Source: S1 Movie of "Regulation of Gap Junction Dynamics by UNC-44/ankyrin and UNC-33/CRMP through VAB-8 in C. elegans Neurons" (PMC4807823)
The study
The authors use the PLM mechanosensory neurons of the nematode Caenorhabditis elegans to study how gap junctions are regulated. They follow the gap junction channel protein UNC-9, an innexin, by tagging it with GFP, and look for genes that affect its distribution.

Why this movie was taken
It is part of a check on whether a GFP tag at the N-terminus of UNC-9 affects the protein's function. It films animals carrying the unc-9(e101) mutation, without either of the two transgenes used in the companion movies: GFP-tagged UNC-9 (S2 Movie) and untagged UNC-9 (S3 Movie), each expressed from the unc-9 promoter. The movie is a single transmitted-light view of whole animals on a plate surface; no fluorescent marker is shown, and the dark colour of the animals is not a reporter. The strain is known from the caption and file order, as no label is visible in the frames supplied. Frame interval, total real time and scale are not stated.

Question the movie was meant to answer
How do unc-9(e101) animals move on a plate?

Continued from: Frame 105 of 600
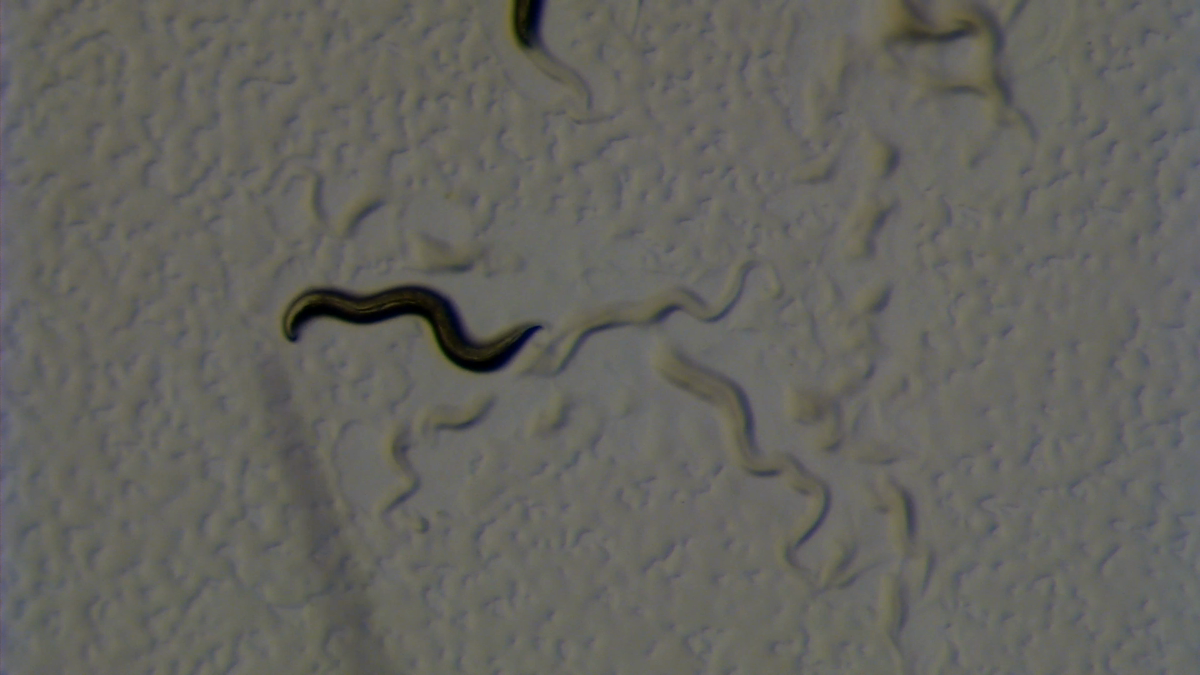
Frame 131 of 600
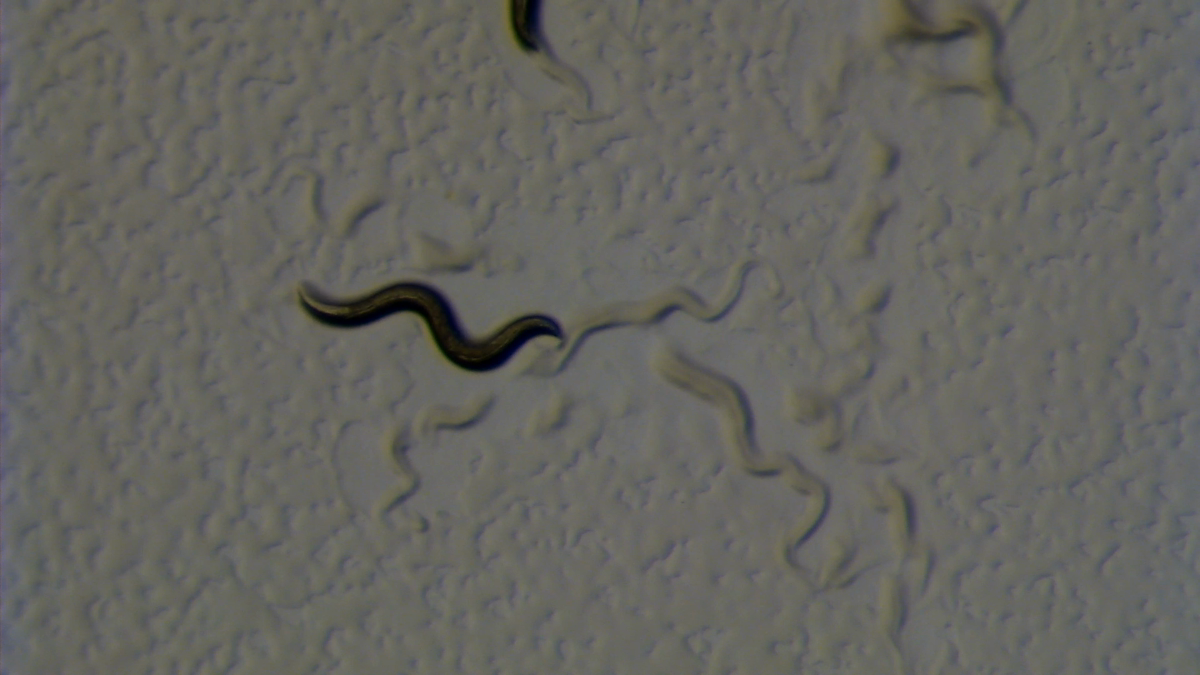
The animal is backing again after the second prod, so its reversal circuit can again move the body, though weakly. The tail extends rearward from the first frames after the pick leaves, by a little under a tenth of a body length in all, while the trunk bends stay nearly fixed on the agar. About midway the tail hooks toward the opposite side, starting a new backward bend, probably under A-type motor neuron drive, though the old groove beside it could be steering the tip. The nose retreats only in the later part of the interval, after the head has uncurled.

The head moves fastest: the curl opens without the pick, and the neck then bends to the other side. That favours active muscle alternation over the passive nudge considered earlier.

Modest backing after both prods, starting soon after release each time, makes a touch response more likely. In other work, removing UNC-9 from A-type motor neurons abolished their coupling to AVA, weakened AVA's chemical drive onto them and impaired backing after head touch (PMC5364397). Weak output with a prompt start would fit, but a light stimulus could also produce a short reversal. The second animal barely moves.

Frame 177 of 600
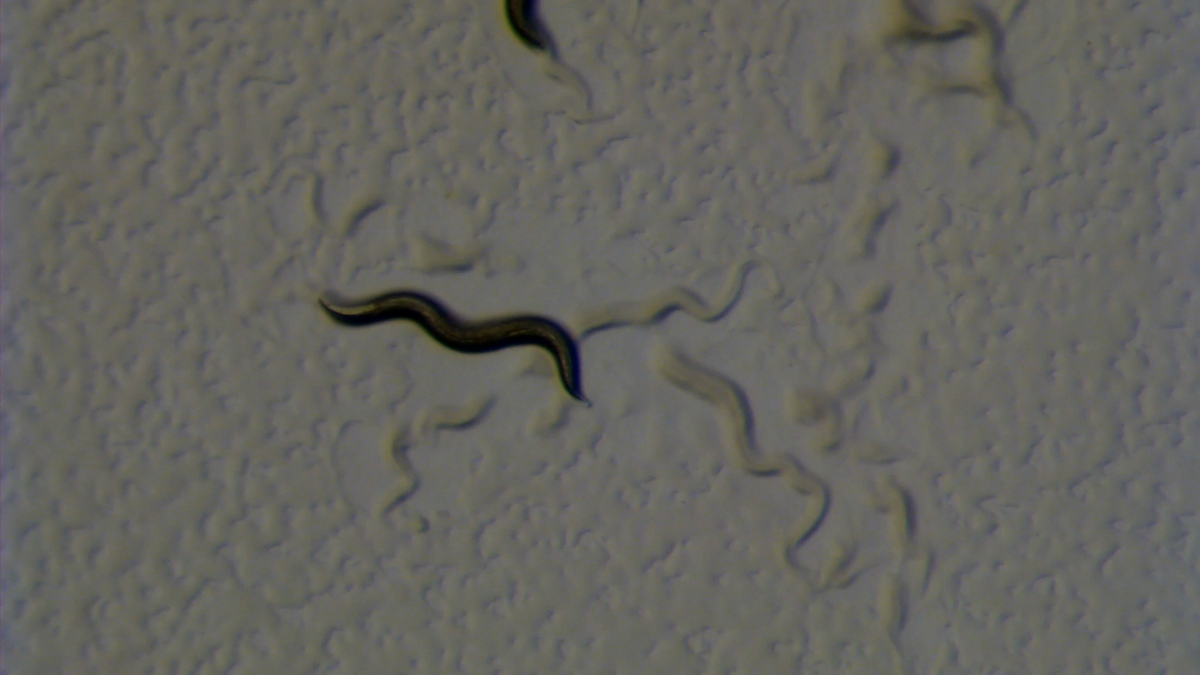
The reversal circuit continues to back the animal up, and the posterior muscles carry a new bend into the body. The tail turns fastest in the first half of the interval, then extends slowly to the side. It leaves the existing groove, so groove steering alone cannot explain the bend; active one-sided contraction, probably under posterior A-type motor neurons, fits better.

The trunk takes part too. The body slides back through its bends by roughly a seventh of its length, mostly in the first half, so every trunk bend moves headward relative to the body as in a backward wave. The nose withdraws by less than a tenth of a body length, partly because flattening bends lengthen the animal's reach and hide some of the backing. The mid-body bend grows shallower as it moves headward. Its muscles may be relaxing without an equally strong contraction replacing them. Weak AVA drive onto A-type motor neurons or poor electrical coupling between muscle cells could both do this, and posture cannot separate them.

The head swings to one side and then back, so its alternation continues during backing. Without renewed prodding, this second reversal has lasted, though slowly.

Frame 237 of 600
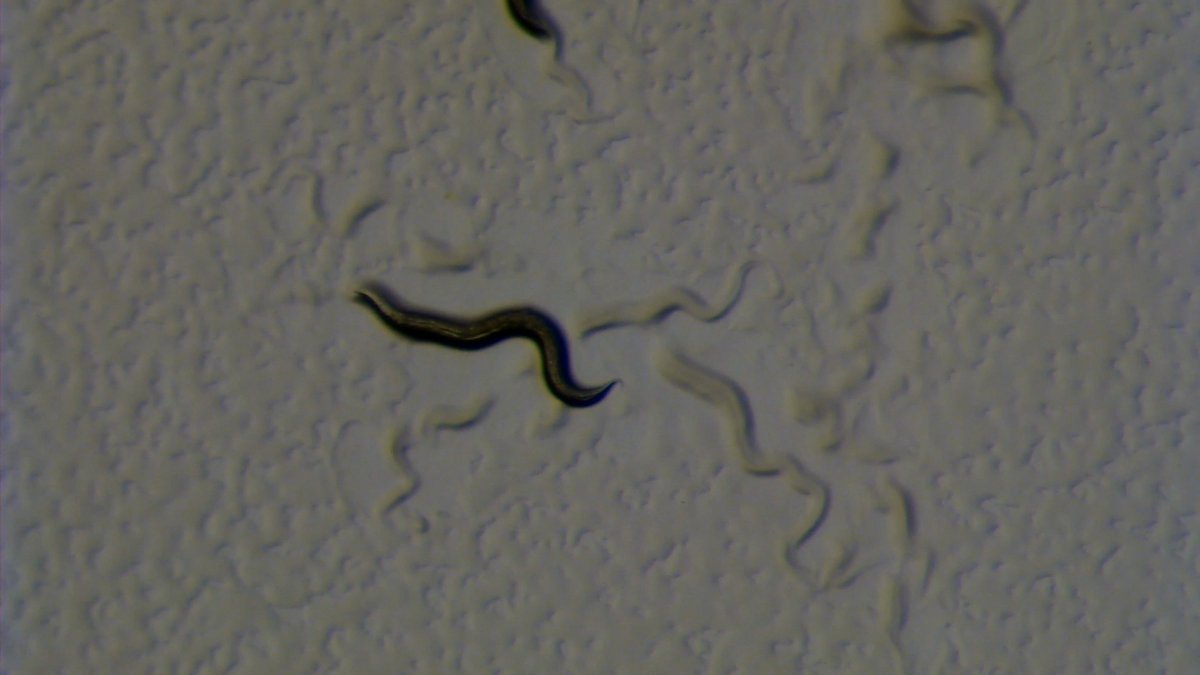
The reversal circuit is still backing the animal, and bending now alternates at the tail. Having bent one way in the last interval, the tail hooks to the opposite side, fastest in the first third, so muscles on the two sides have probably taken turns under posterior A-type motor neurons. The next bend forward deepens and shifts slightly headward on the agar, so the backward wave is being actively reinforced as the body slides through it.

The wave weakens toward the head. The bend behind the neck flattens until the anterior body is almost straight, so headward spread is incomplete. Weak AVA drive onto A-type motor neurons or poor coupling between muscle cells could explain this, but posture cannot decide, and some loss of depth toward the head may be normal in backing.

The nose retreats about a tenth of a body length, as far as the tail and as far as the body slides, so front and back now keep pace. The head swings briefly to one side, then straightens. Retreat slows later without stopping, so unc-9(e101) permits a prolonged but sluggish reversal.

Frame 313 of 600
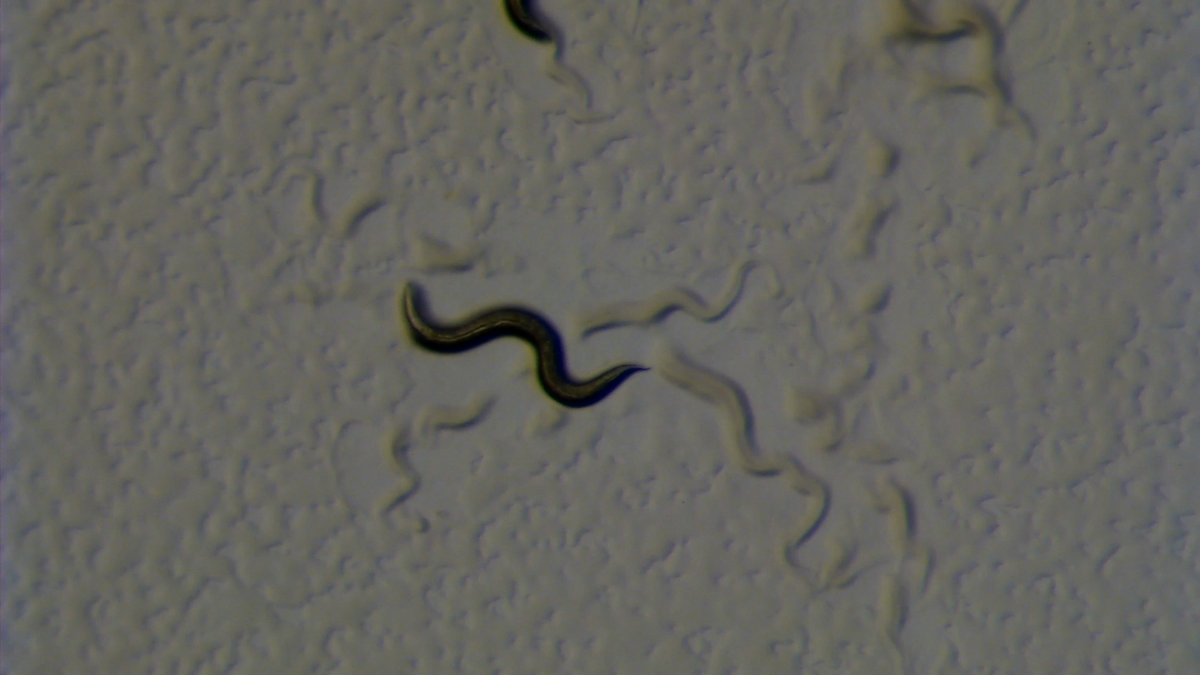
The reversal circuit is still producing backward motion, but its drive is fading and uneven. The tail uncurls and extends rearward by a little over a tenth of a body length, and the trunk slides back about a tenth, more than half of it in the first third. The tail then gains ground slowly until its tip turns slightly the other way, suggesting that tail muscles still alternate. The trunk bends shift little on the agar, so the posterior body mostly slides back through its existing bends.

Head muscles follow a different time course: the nose hooks to one side, straightens, then swings quickly the other way late on. Much of the nose's retreat comes from this swing and overstates whole-body backing. The swing also deepens the bend behind the neck, so the anterior flattening in my last note was temporary rather than lasting failure of muscle contraction.

A late backward wave could contribute, but rapid head bending with little tail movement probably reflects local SMD and RMD drive. Poor head-body coordination would fit loss of UNC-9, although a normal reversal ending could look similar. No forward run has begun.

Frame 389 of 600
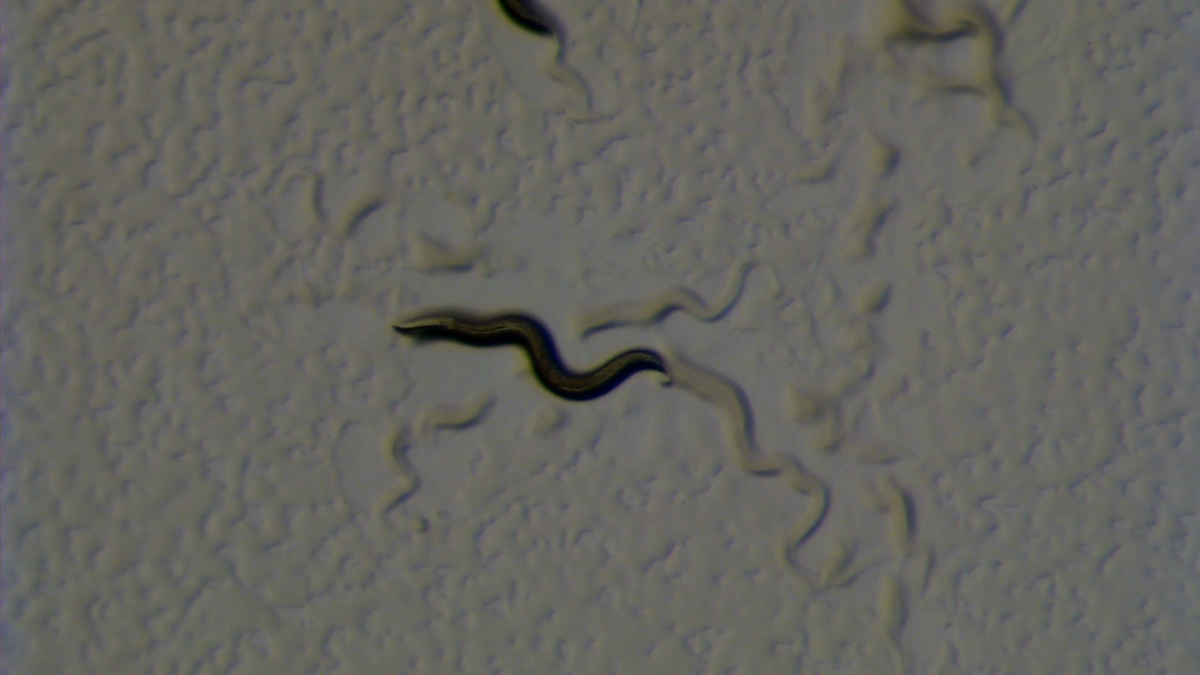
The reversal circuit is still moving the body slowly backward, so the fading I described at frame 313 was not the end of the reversal. The tail first bends to one side while extending, then hooks toward the other, so posterior A-type motor neurons are probably still alternating the two sides. The ridge of the old groove could help turn the tip.

The middle bends stay almost fixed on the agar. More of the posterior body now lies behind them and less of the anterior body ahead, which suggests the animal slid back by roughly a tenth of its length. The nose does not withdraw because the neck straightens over the same period, hiding the backing.

The bend behind the neck flattens again, as it did earlier in this reversal, so the headward wave arrives weakly. Head muscles meanwhile produce repeated small hooks, probably RMD- and SMD-driven foraging. Weak coupling to A-type neurons or between muscles remains a plausible explanation.

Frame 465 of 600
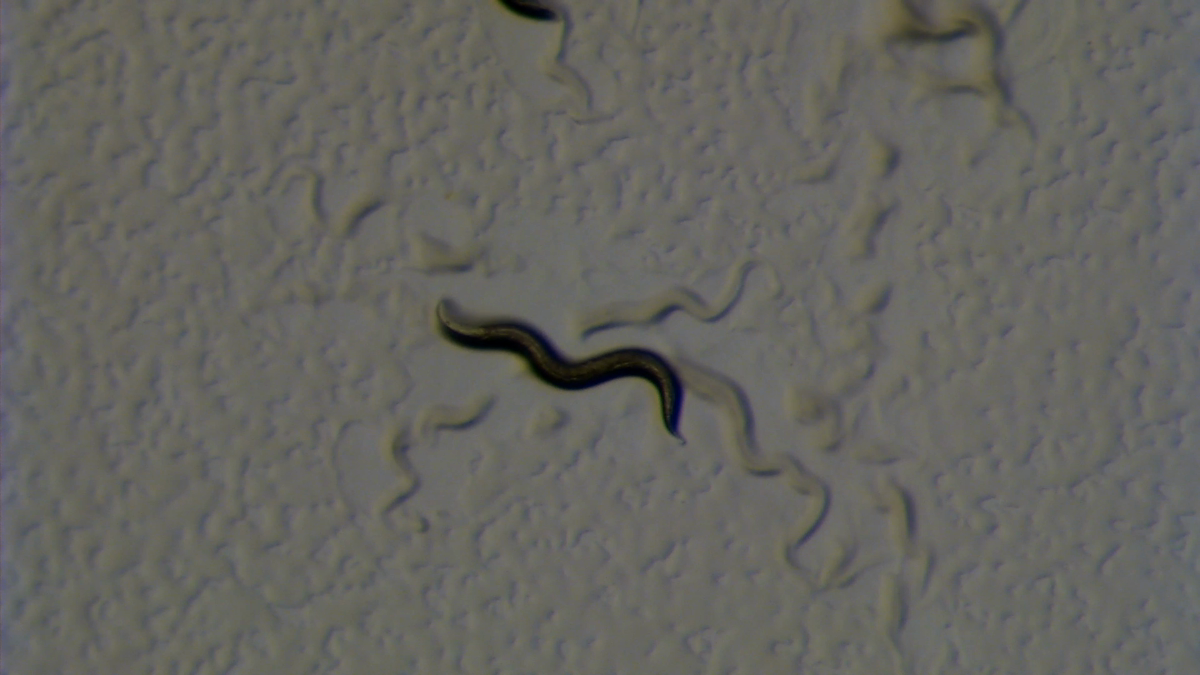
The reversal circuit is still driving slow, fairly steady backing, now with clear movement at both ends. The tail extends by nearly a fifth of a body length while the nose retreats somewhat less, helped partly by its late curl, so the neck no longer hides the backing. The tail's hook grows into a broad bend that leaves the old groove. That weakens my suggestion that the groove's ridge turned it, and favours sustained one-sided contraction under posterior A-type motor neurons.

The bend just ahead stays nearly fixed on the agar as the body slides back through it. The mid-body bend shifts slightly headward but becomes shallower, so the backward wave again weakens as it spreads. Weak AVA-to-A-type coupling or poor coupling between muscles would still fit.

The nose hooks, straightens, then curls more strongly to the same side, probably under RMD and SMD control. The second animal also shifts farther out of view, without visible prodding.

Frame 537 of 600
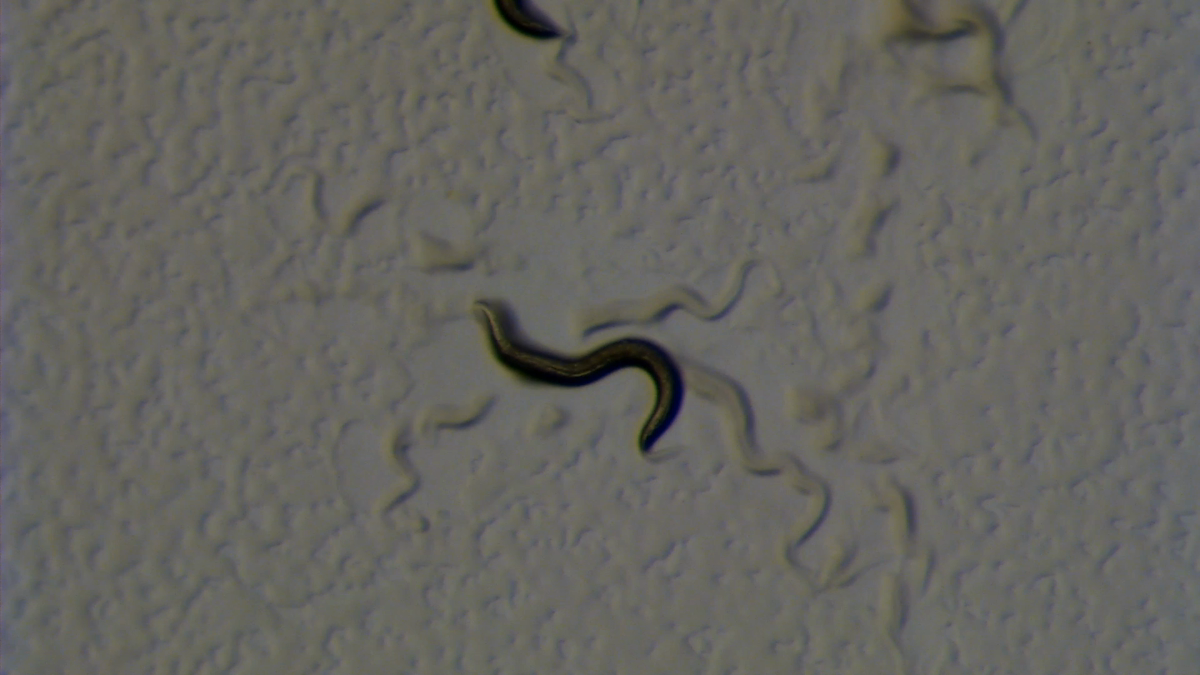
The reversal circuit keeps driving slow backing, and the bend nearest the tail stays strong. The tail curves steadily further to the side it was already bending toward, so one set of posterior muscles probably stays contracted under A-type motor neurons, without alternating as earlier. The nose retreats by about a tenth of a body length, and more of the body now lies behind the posterior bend, so the animal is slipping back through it.

The mid-body bend broadens and grows much shallower, and the bend about a third of the way back from the nose almost disappears, while the neck just ahead of it is sharply bent. The backward wave therefore fades before it reaches the neck, and the neck bend is probably made locally by head muscles. This repeated fading fits weak A-type recruitment or poor coupling between muscles. The head hooks, straightens, curls again, then opens, with the nose finally tipping the other way: alternation much faster than the tail's.

The second animal slides back into view along its groove without visible prodding. A change of direction without the pick therefore seems possible in these animals, though most of this one is out of view, and that slightly weakens the case that touch alone explains the long reversal.

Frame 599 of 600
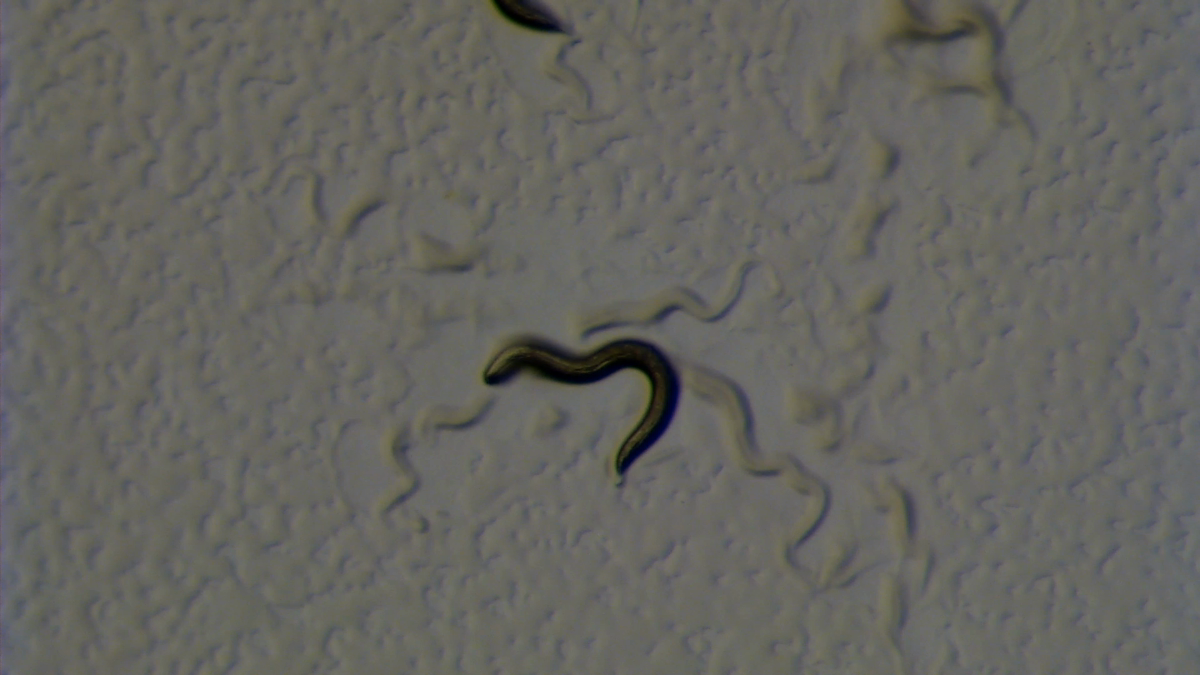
The reversal circuit is still easing the body backward as the movie ends, while the head and neck muscles drive a separate, faster bend. The tail moves about a seventh of a body length, slowing midway, then moving again as the posterior body straightens and its tip turns slightly the other way. The trunk slides back by a similar amount. Posterior muscles are therefore probably alternating slowly after all, rather than only holding one side contracted.

The nose curls and sweeps to the opposite side, mostly in the middle of the interval, and the curl broadens back into the neck. The anterior flattening was again temporary. A bend spreading tailward from the head while the tail backs could reflect competing B- and A-type drive, as loss of UNC-9 coupling might produce, but an ordinary head swing would look similar.

Mid-body bends barely move on the agar, and the second animal almost holds still. In this movie, unc-9(e101) animals can move, but the focal animal gains little ground per bend cycle of its head, and head and body bends are poorly coordinated. It shows no sustained forward run.

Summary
*C. elegans* crawls by passing alternating contractions of dorsal and ventral body-wall muscles along its body. B-type motor neurons drive forward waves and A-type drive backward ones; from other work, UNC-9 electrically couples muscle cells (PMC3793928) and, with UNC-7, links command interneurons to motor neurons (PMC2694797). At frames 1–47 this unc-9(e101) animal bent its head while its trunk held its curves. A pick passed over the head at frames 31–53, with contact likely from about 43. Weak backing began within a few frames of its release, was clear by frame 71 and had nearly stalled by frame 97. After a second likely touch at frames 97–103, backing resumed at once and continued unevenly to frame 599. From frame 53 to the end the body slid back about one body length along its own curved path, and the nose ended about three-quarters of a body length from its start. Backward waves travelled from tail toward head with deep posterior bends, and bends behind the neck repeatedly flattened and returned (frames 237, 389, 537). Head muscles bent on a faster schedule throughout. The second, partly visible animal slid along its groove without visible prodding, fastest around frames 43–61.

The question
The movie answers partly. The focal unc-9(e101) animal can contract muscles on both sides, respond to likely head touch and back up, but it gains ground very slowly. After the second prod it covers roughly 0.2 body length per 100 frames, and twice that in its best early bout. In the companion movies, animals given GFP-tagged or untagged UNC-9 back at about 0.9–1 body length per 100 frames after similar prods, and the animal with the tagged protein also makes forward runs. If the movies share a frame rate, which is not stated, the mutant is about four to five times slower, and both transgenes restore much of the speed. No sustained forward run appears here, so forward ability is not tested well. One mutant is fully visible, prodding complicates its behaviour, and no wild-type animal is shown, so the severity and cause of the defect stay open.

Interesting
1. Head bending outpaces tail bending (frames 313–599). Head circuits may work while poorly entraining the body. I am fairly sure of the mismatch, less sure how abnormal it is. Track curvature in wild type, then restore UNC-9 only in neurons or only in muscle.

2. Backing outlasts the second likely touch by nearly 500 frames, yet covers only about one body length, near the distance a companion animal with tagged UNC-9 backed in about 150 frames. It may be an ordinary reversal run in slow motion. Other work points both ways: removing UNC-9 from A-type neurons weakened AVA's chemical drive and impaired backing after head touch (PMC5364397), whereas loss of UNC-7 coupling released A-type rhythms and biased animals toward backing and pausing (PMC5780044). The two together could give persistent but feeble backing. I am moderately sure the reversal is slow, unsure why. Image calcium in AVA, A and B neurons, with and without measured touch.

3. The backward wave fades behind the neck, then recovers (frames 237–313, 389–465, 537–599). Anterior bends are not clearly shallower than in the companion animals' reversals; the mutant's posterior bends are deeper instead. The fading may therefore be partly normal, and the stronger abnormality may be slow propagation of deep tail bends. My confidence is low to moderate. Image muscle calcium along the body during optogenetic AVA activation, and compare muscle-specific rescue.

